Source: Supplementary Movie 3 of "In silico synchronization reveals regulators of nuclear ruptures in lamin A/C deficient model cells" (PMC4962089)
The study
The authors develop live imaging and automated tracking to study spontaneous ruptures of the nuclear envelope, the barrier between nucleus and cytoplasm, in cultured cells lacking A-type lamins (structural proteins lining the inside of the envelope).

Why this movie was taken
It is a close view of one Lmna knockout mouse embryonic fibroblast (MEF-LKO), with no drug treatment mentioned, co-expressing two reporters. Left panel: H2B-GFP, a histone firmly bound to chromatin, used as the nuclear reference. Middle panel: mCherry-NLS, a fluorescent protein with a nuclear localization signal, normally concentrated in the nucleus but able to move to the cytoplasm if the envelope is breached. Right panel: merge, H2B in red and NLS in cyan. Images are single confocal sections. The printed clock runs from 0 to 252 min; 85 frames suggest about 3 min per frame. No scale bar is visible.

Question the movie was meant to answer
How do nuclear shape, the chromatin signal and the distribution of the NLS reporter behave over time in this cell, and are any changes in them related in time or place?

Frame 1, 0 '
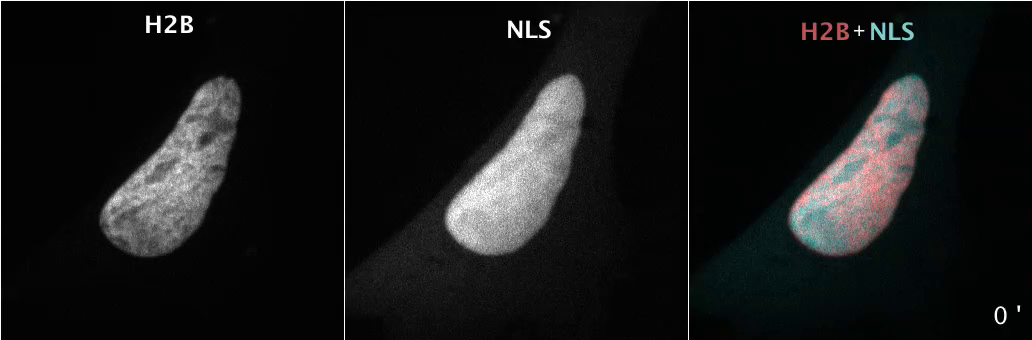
This fibroblast begins with a working nuclear barrier: mCherry-NLS is strongly concentrated in the nucleus, leaving only a faint signal that outlines the spread, elongated cytoplasm. That gradient is a steady state. Importins carry the reporter in through nuclear pores, and the double membrane keeps it from escaping faster than it is recovered. H2B-GFP is bound to DNA, so it marks where the chromatin lies whether or not the barrier holds. It forms an uneven network with dark pockets that NLS still fills, probably nucleoli or other chromatin-poor regions, so these are not holes in the nucleus.

Normally A-type lamins stiffen the meshwork beneath the inner membrane and help it resist the pull and compression of the cytoskeleton. This cell lacks them and must rely largely on B-type lamins and on chromatin itself. The nucleus is elongated, broad at one end and tapered at the other, with shallow indentations along one side. Such a shape fits a soft envelope under cytoskeletal force, though one frame cannot show that force.

The test is whether the envelope now fails. A rupture should spill NLS into the cytoplasm while H2B stays put, and resealing should let import restore the gradient. Chromatin may also bulge or thin locally, which would point to the weak site.

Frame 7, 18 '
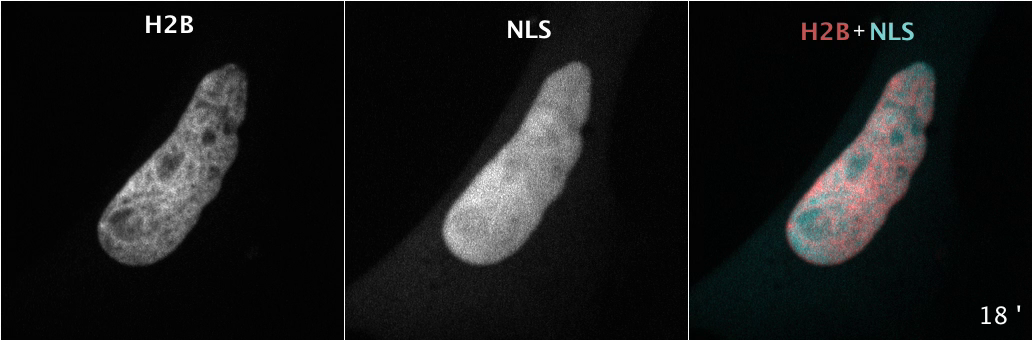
The nuclear barrier holds through these 18 minutes while the nucleus slowly changes shape. mCherry-NLS stays concentrated inside and the cytoplasm does not brighten. The nucleus dims by about an eighth in NLS, but H2B, which cannot leak, dims as much while the nuclear section grows by about a tenth. Most of the dimming is therefore dilution in a spreading or swelling nucleus, perhaps with a little bleaching, and not a leak.

The nucleus lengthens by about an eighth at nearly constant mean width, and the indentations along one flank deepen into a scalloped edge, with a notch near the tapered end. A small body that excludes NLS lies in the cytoplasm beside that notch, perhaps a vesicle or vacuole pressing on the envelope. Cytoskeletal squeezing or folding of a slack envelope would also fit. Either way, a lamina lacking A-type lamins probably yields easily.

The chromatin-poor pockets sharpen, and several are now slightly dim in NLS too, which refines the earlier note: they are not fully filled by the reporter. Partial exclusion fits dense nucleoli. H2B shows no chromatin herniation so far, so deformation alone has not breached this envelope.

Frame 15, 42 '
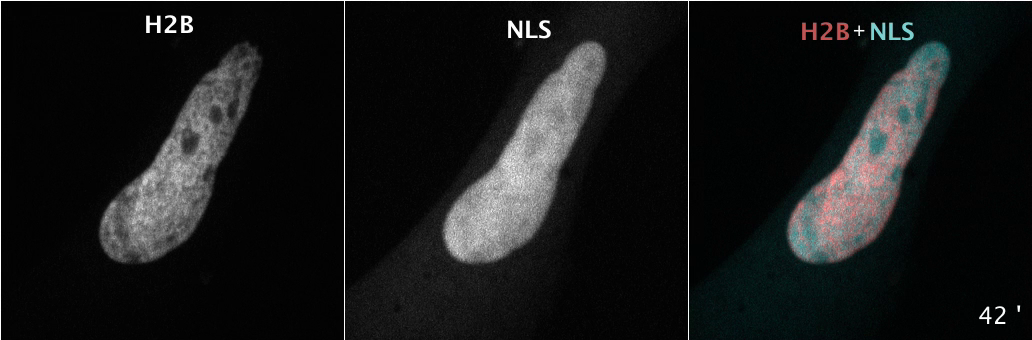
The nucleus pushes out a chromatin-poor bulge at its narrow end, and the envelope around it still holds. From about 27 to 33 minutes the tip rounds into a small knob set off by a shoulder, then persists as the nucleus lengthens. There H2B falls from about two-thirds to just over half of its mid-nuclear level, while mCherry-NLS stays at about four-fifths. Defocus or a thinner tip should dim both, so chromatin is probably thinned locally while nucleoplasm flows in. In other cells, lamin-B filaments are diluted where the envelope is sharply curved, which favours rupture (PMC8928808); lamina is not labelled here, so a weak lamina at this tip is a guess.

A waist forms beside the NLS-excluding body, and the nucleolus-like pockets line up along the narrow part, consistent with squeezing and pulling along the cell's long axis. The scalloped flank largely smooths out, so those folds were reversible. Cytoplasmic NLS shows no abrupt rise, so there is no sign of rupture yet, but the tip is now the place to watch.

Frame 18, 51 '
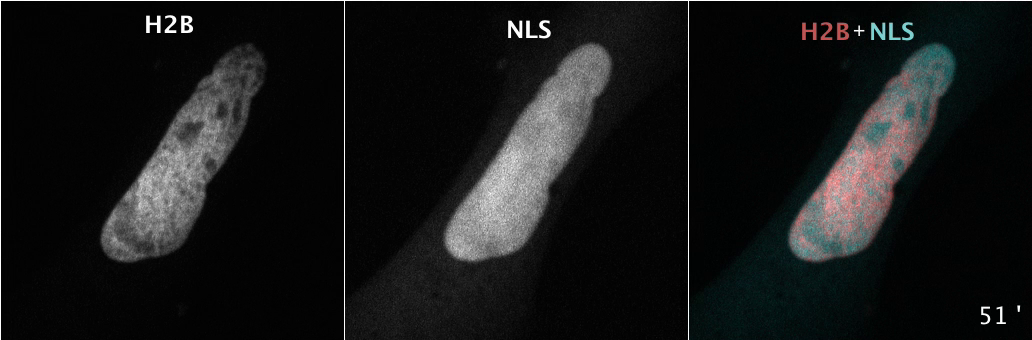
The envelope keeps its barrier while the bulge at the narrow end grows wider and more distinct. Between 42 and 51 minutes the tip swells into a rounded cap, with indentations now on both sides of its base. H2B there drops to less than half its mid-nuclear level, reduced to thin strands and a faint rim, while mCherry-NLS stays at about four-fifths. That matches nuclear blebs in other cells, where DNA density is about half that of the nuclear body (PMC11883270). Nucleoplasm is probably being pushed into a compliant patch of envelope faster than the connected chromatin network can follow. A local loss of lamina would explain this, but so would outside constriction at the neck.

The rest of the nucleus redistributes too: the broad end narrows and the waist fills out, leaving a more even rod, and the largest nucleolus-like pocket turns from round to angular. This fits a soft nucleus remoulded by changing forces, though rotation through the section could contribute. The notch beside the NLS-excluding body persists without leakage. Cytoplasmic NLS shows no clear jump, so bulging continues here without detectable rupture.

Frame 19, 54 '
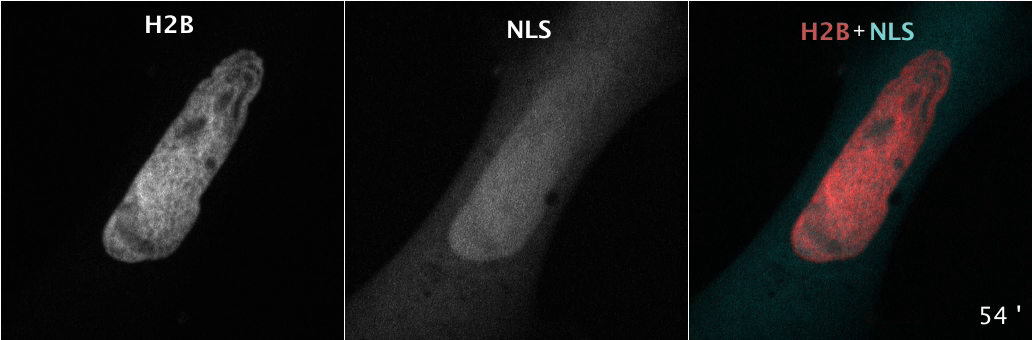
The nuclear envelope has ruptured. In under three minutes mCherry-NLS drops sharply in the nucleus and floods the cytoplasm, while H2B-GFP stays on chromatin inside a still-defined nuclear outline. Bleaching or defocus would not brighten the cytoplasm, so this is a real leak, too fast for importins to counter.

The breach is probably at the bulge. NLS no longer distinguishes the tip from its surroundings, and the cytoplasm beyond it is brighter than at the opposite pole, where the broad end still retains more reporter. That gradient fits outflow through the tip, although the hole itself is not visible. The cap also shrinks and narrows, and its sparse chromatin gathers into denser strands, as if nucleoplasm under pressure escaped and the envelope slackened around what remained. No chromatin visibly spills out.

The NLS-excluding body now stands out as a round void in the filled cytoplasm, consistent with a vacuole; the notch beside it shows no sign of being the exit.

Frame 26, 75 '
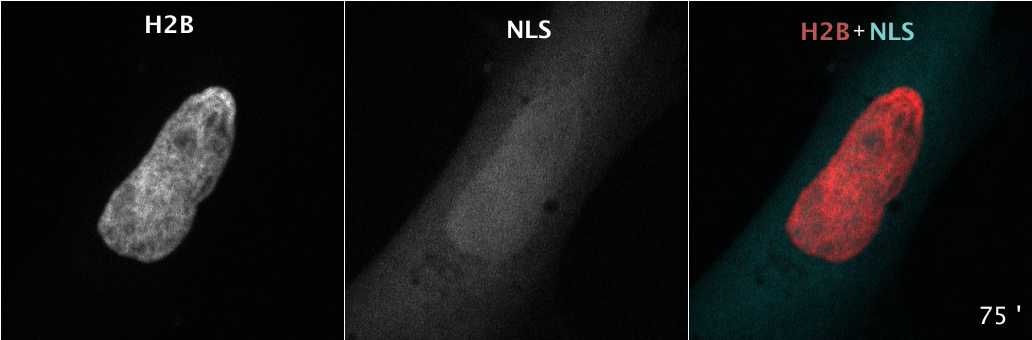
The nuclear barrier stays compromised while the ruptured tip collapses and its chromatin compacts. By 57 to 60 minutes mCherry-NLS has nearly equalised between nucleus and cytoplasm, including the broad end that still held more at 54, so the leak has drained the whole nucleus. A small nuclear excess persists, probably because import continues against the leak. Twice the nucleus partly refills, at 63 and 69 minutes, and twice it drains within one frame, at 66 and 72. The excess falls most at the tip, and H2B shows no matching drop. These look like brief partial reseals that reopen, so durable repair is not shown.

At the tip, H2B first forms a thin ring around an empty pocket, which shrinks by 60 minutes, fills by 63 and is a dense, bright cap by 66. Its H2B goes from about half to about 1.2 times the mid-nuclear level. Loss of pressure probably let the bulge fall back, drawing its stretched chromatin together. In other cells, BAF recruits repair machinery including ESCRT-III to such sites (PMC8909658), but neither is labelled here. The nucleus shortens by about a fifth, mainly by retraction of the tip, and its body widens; its section is about a tenth smaller than before rupture, consistent with a drained nucleus and a slack envelope.

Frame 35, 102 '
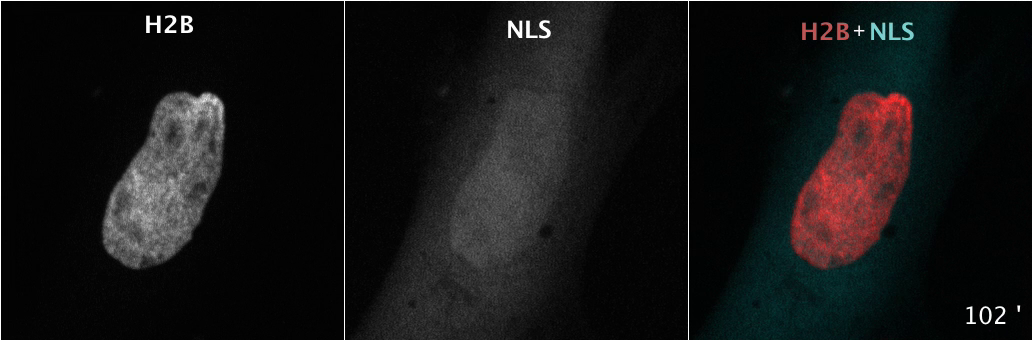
The nuclear barrier keeps flickering between partial repair and renewed failure. mCherry-NLS climbs a little by 81 minutes and drains again by 84. By 90 the whole nucleus, tip included, is clearly brighter than a slightly dimmer cytoplasm, but by 93 that gain is gone. It then refills over 96 and 99 minutes to the same level as at 90, and drops again by 102. H2B makes no matching jumps, and the cytoplasm beyond the tip tends to change in the opposite direction, so this is reporter crossing the envelope: import gains over two or three frames, then a leak undoes it in under three minutes. In each drop the tip loses a larger share of its excess over the cytoplasm than the broad end does, as in the first rupture, which suggests that the same weak site keeps reopening. In other MEFs, a bleb can likewise remain a persistent site of repeated rupture (PMC13761373).

The dense H2B cap persists as a scar-like patch at the old rupture site. Beside it the nuclear end broadens into a rounded shoulder, leaving a cleft between them by 102 minutes. The cap may be stiffer or tethered while the softer neighbouring envelope expands, though no new chromatin-poor bulge has formed.

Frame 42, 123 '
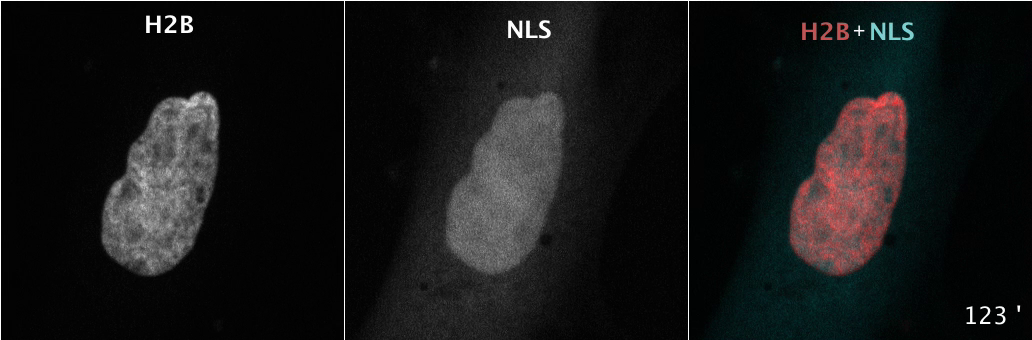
The nuclear envelope has probably resealed well enough for import to win, this time without a visible relapse. mCherry-NLS rises in the nucleus from 105 minutes and levels off by about 117 to 123, while the cytoplasm dims a little. This transfer, without a comparable rise in H2B, shows reporter being recovered. Loss took under three minutes because it was flow through a hole; refilling takes over ten, as expected if importins must carry the reporter back through pores. The old rupture tip now holds NLS about as well as the broad end, so the earlier outflow gradient is gone. Repair at the membrane itself is inferred, not seen.

The H2B cap rounds into a small knob beside the cleft but stays dense, its brightest part still nearly twice the typical nuclear level. The barrier has therefore recovered before the chromatin at the wound relaxes. From about 114 to 117 minutes the flank opposite the NLS-excluding body folds into deeper notches and the broad end rounds out. The nucleus thus remains easily deformed, with no leak at these notches.

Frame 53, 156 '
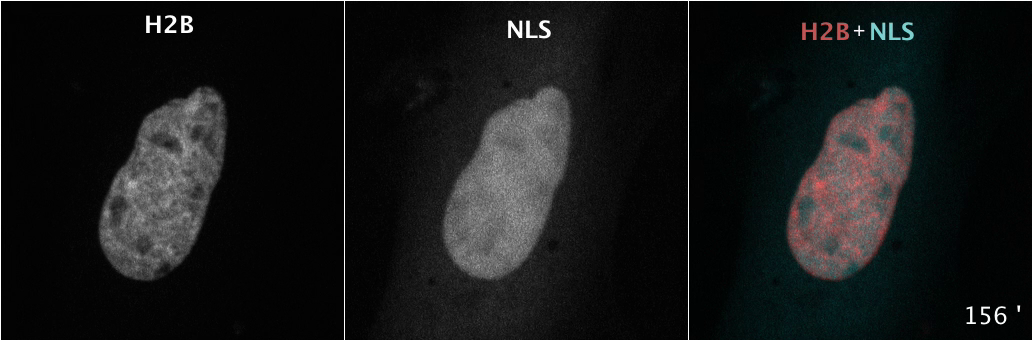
The nuclear envelope now holds for the whole interval, which strengthens the case for durable resealing. mCherry-NLS continues to climb in the nucleus while the cytoplasm dims, with no relapse like those up to 102 minutes. Importins are probably still recovering reporter lost in the earlier leaks, so the plateau I noted by 123 minutes was only a pause. The nuclear section grows by a further 7% while mean H2B falls, so fixed chromatin is being diluted. In fission yeast, protein build-up in the nucleoplasm swells the nucleus osmotically (PMC9410708); the same may happen here, though flattening would look alike in one section.

The chromatin at the wound now relaxes: the dense cap stays bright until about 138 minutes, then disperses, and tip H2B falls from about 1.2 to 0.9 of mid-nuclear by 156, leaving only a brighter patch at the base of the cleft. The cleft deepens by 150 and the knob beside it projects further by 156, evenly filled with NLS, so the mended site is sealed but probably compliant. The flank notches flatten by about 129 to 135 minutes without any leak.

At the cell margin a ring-shaped, NLS-containing ruffle rises at 150 minutes and has contracted by 153, probably a macropinocytic cup.

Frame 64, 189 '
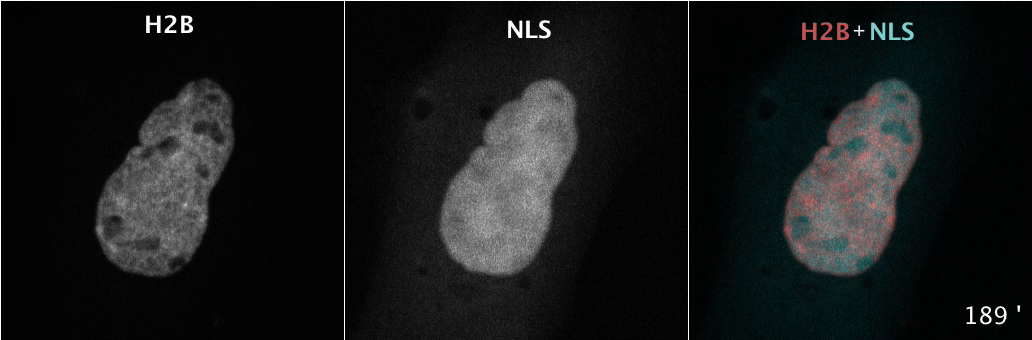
The barrier holds throughout while the soft nucleus swells and is remodelled into lobes. mCherry-NLS stays high in the nucleus and low in the cytoplasm, with no sudden spill. The nuclear section peaks at about 183 minutes, roughly a third larger than at its post-rupture minimum, while mean H2B falls almost in proportion, as if the same chromatin fills a larger nucleus. Refilling by import, or flattening, could cause this.

The old rupture end broadens and its cleft opens into a sloping taper by about 174 to 177 minutes. The opposite end swells, making the nucleus pear-shaped. Between 183 and 186 minutes a sharp notch cuts into one flank with an indentation opposite that is already shallower by 189, setting off a rounded side lobe. Uneven actomyosin squeezing could produce this waist, but neither actin nor myosin is labelled. Tip H2B is back to about its level at the start, well above that before rupture, so no new chromatin-poor bulge is forming.

Two new NLS-excluding bodies appear. One lies near the tip from 159 minutes and soon touches the nucleus, a short way from the notch. The other appears at the cell margin by 168, just after a curved ruffle there, as a dark lumen in an NLS-bright ring. It then moves inward, as expected of a macropinosome.

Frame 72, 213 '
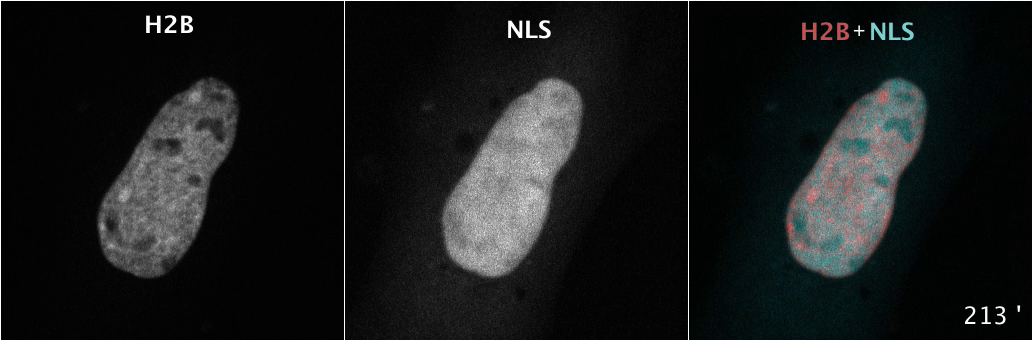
The nuclear barrier keeps holding as the envelope folds and unfolds. mCherry-NLS becomes about a fifth brighter in the nucleus by 213 minutes over a dim cytoplasm. H2B also rises by about a tenth as the section narrows, so roughly half of that gain is concentration and the rest shows import still ahead.

The sharp notch that set off the side lobe relaxes within about three minutes and is gone by 198, so that lobe was a temporary deformation of a soft nucleus. The opposite flank then buckles: its shallow indentation sharpens by 204 minutes, and by 213 a thin NLS-poor line runs inward from it. This is probably an envelope fold pushing cytoplasm into the nucleus, though the membrane is unlabelled. Meanwhile the broad end narrows and the nucleus becomes a more even rod, consistent with shifting cytoskeletal forces. The body that arose at the cell margin crosses the cytoplasm, most quickly from 198 to 207 minutes, and by 213 lies beside the flank opposite this fold, which it does not yet dent.

The old rupture end stays rounded, with H2B at about three-quarters of the mid-nuclear level and a small dense focus at its shoulder, but forms no distinct new bulge. In this cell, folding alone does not breach the envelope.

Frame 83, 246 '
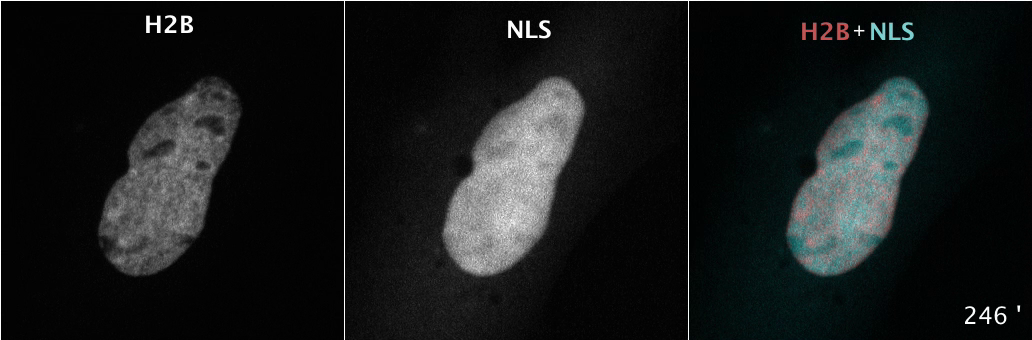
The barrier still holds as one dent in the soft nucleus relaxes and another forms around the vacuole-like body that came from the cell margin. The NLS-poor line on the opposite flank is gone by 216 minutes, but the indentation there sharpens again at 222 to 225 before flattening by about 228 to 231, as expected of a reversible fold. The body closes on the nucleus by about 219 to 225. Only then does the envelope hollow next to it, into a deep notch that the body fills by 231 to 234 and that persists to 246. The body arrived first and stayed round, so it more likely indents the nucleus than the nucleus engulfs it by chance, although force was not measured. The neighbouring nucleolus-like pocket becomes a slanted wedge, suggesting that deformation reaches the interior.

At 231 minutes a sharp cleft briefly sets off the old rupture end as a round knob; it is shallower by 234 and a gentle shoulder by 246. H2B there is about 0.7 of the mid-nuclear level, as at the start, and NLS stays high, so this is a shape change without renewed chromatin thinning. Cytoplasmic NLS stays low. In this cell, visible leakage has followed the chromatin-poor tip bulge, whereas repeated flank notches have not been followed by rupture.

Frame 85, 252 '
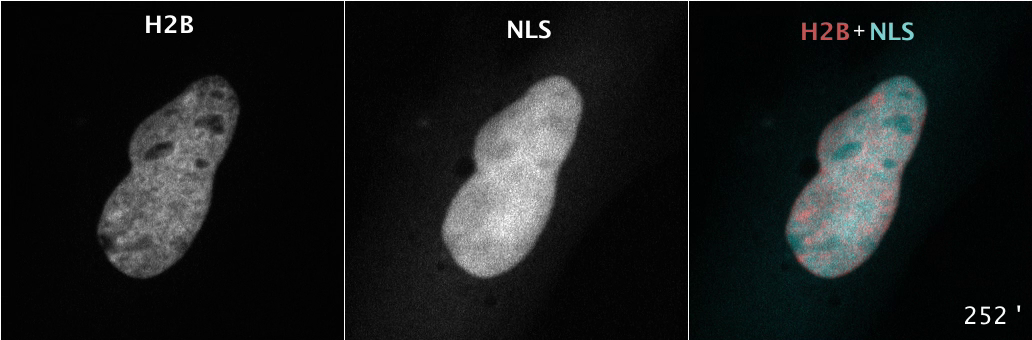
The fibroblast ends the movie with its nuclear barrier intact and its nucleus still soft. mCherry-NLS in the nucleus is back to nearly its starting brightness, and its ratio to the cytoplasm to about four-fifths of the starting value. The reseal inferred at about 105 to 123 minutes has thus held for some two hours. The envelope still cups the body that travelled in from the cell margin, and by 252 minutes a shallow dip on the opposite flank gives the nucleus a slight waist, perhaps another passing deformation. The old rupture end remains rounded, with H2B and NLS both close to their starting share of the mid-nuclear level, and no new bulge forms.

Across the movie, the chromatin-poor bulge preceded NLS loss and its collapse followed. Several short refills then failed before one lasted, with the leak gradient pointing to the bulge end each time. Chromatin there stayed dense well into the recovery and dispersed later. This links shape, chromatin and leakage in time and probably in place. A locally weak lamina under pressure would explain the link, but neither was measured, and this is one cell in single sections.

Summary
In this fibroblast, nuclear mCherry-NLS reflects a balance between import through the pores and leakage across the envelope, while DNA-bound H2B-GFP stays put and reports chromatin. Without A-type lamins, the envelope presumably has a weakened lamina behind it. The barrier held for 51 minutes as the nucleus lengthened. From about 27 to 33 minutes its narrow end bulged, and by 51 minutes that cap held less than half the mid-nuclear H2B but about four-fifths of the NLS.

Between 51 and 54 minutes the envelope ruptured: NLS flooded the cytoplasm while chromatin stayed in place. The bulge then collapsed, and its chromatin had condensed into a bright cap by 66 minutes. Partial NLS recoveries at 63, 69, 81, 90 and 99 minutes were each lost within about three minutes, suggesting reseals that reopened. From 105 minutes import steadily regained the reporter, and the barrier held to 252 minutes despite repeated notching and lobing. The nuclear section, about a tenth smaller after rupture, grew by a third from its minimum as the reporter returned, peaking near 183 minutes. Resealing is inferred from NLS recovery, since neither membrane nor repair proteins were labelled.

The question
Nuclear shape, chromatin and NLS distribution are linked in time: the chromatin-poor bulge precedes leakage (27 to 51 minutes), NLS loss begins by 54, and bulge collapse with chromatin condensation follows (54 to 66). The delay of some 20 to 25 minutes resembles other MEFs, where over 70% of ruptures come within 25 minutes of bleb formation (PMC13761373). They are probably linked in place too: at 54 minutes the cytoplasm brightened most beyond the bulge, and in the first rupture and each relapse the bulge end lost a larger share of its NLS excess than the broad end. NLS recovers from 105 minutes, but the dense cap persists until about 138 and disperses only by 156, so chromatin relaxation follows resealing. Deformation alone does not predict leakage: flank notches at 114 to 123, 186 to 189, 204 to 225 and 228 to 252 minutes came without visible loss. The movie answers clearly on timing but only partly on place and cause, because the hole is unseen and this is one cell in single sections.

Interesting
First, repair falters repeatedly before it lasts: NLS drops at 66, 72, 84, 93 and 102 minutes after brief gains, then recovers durably from 105. The seal may keep reopening as pressure returns. I am fairly sure of the relapses, the one at 84 being the weakest, and less sure of their site. Imaging labelled BAF and CHMP4B with faster volume stacks would test whether repair proteins return to the same spot.

Second, chromatin at the collapsed tip forms a dense cap that outlasts the leak by over half an hour and loosens as the nucleus swells. It could be simple recoil, or compaction by BAF or by ions entering from the cytoplasm, later undone by swelling. The change is clear, the cause a guess. BAF depletion, volume imaging and a chromatin-compaction sensor could separate these.

Third, an NLS-excluding body appears at the cell margin by 168 minutes after a ruffle, crosses the cytoplasm and by 231 to 234 sits in a nuclear notch without leakage. It is probably a macropinosome, since in MEFs ruffles close into such vacuoles (PMC4689489). The study's first movie shows another knockout cell where a ring-shaped ruffle is followed by a vacuole that reaches and deeply indents the nucleus while nuclear NLS rises. The path is fairly clear; the identity and force are inferred. A fluid-phase dextran and a macropinocytosis inhibitor would test this.

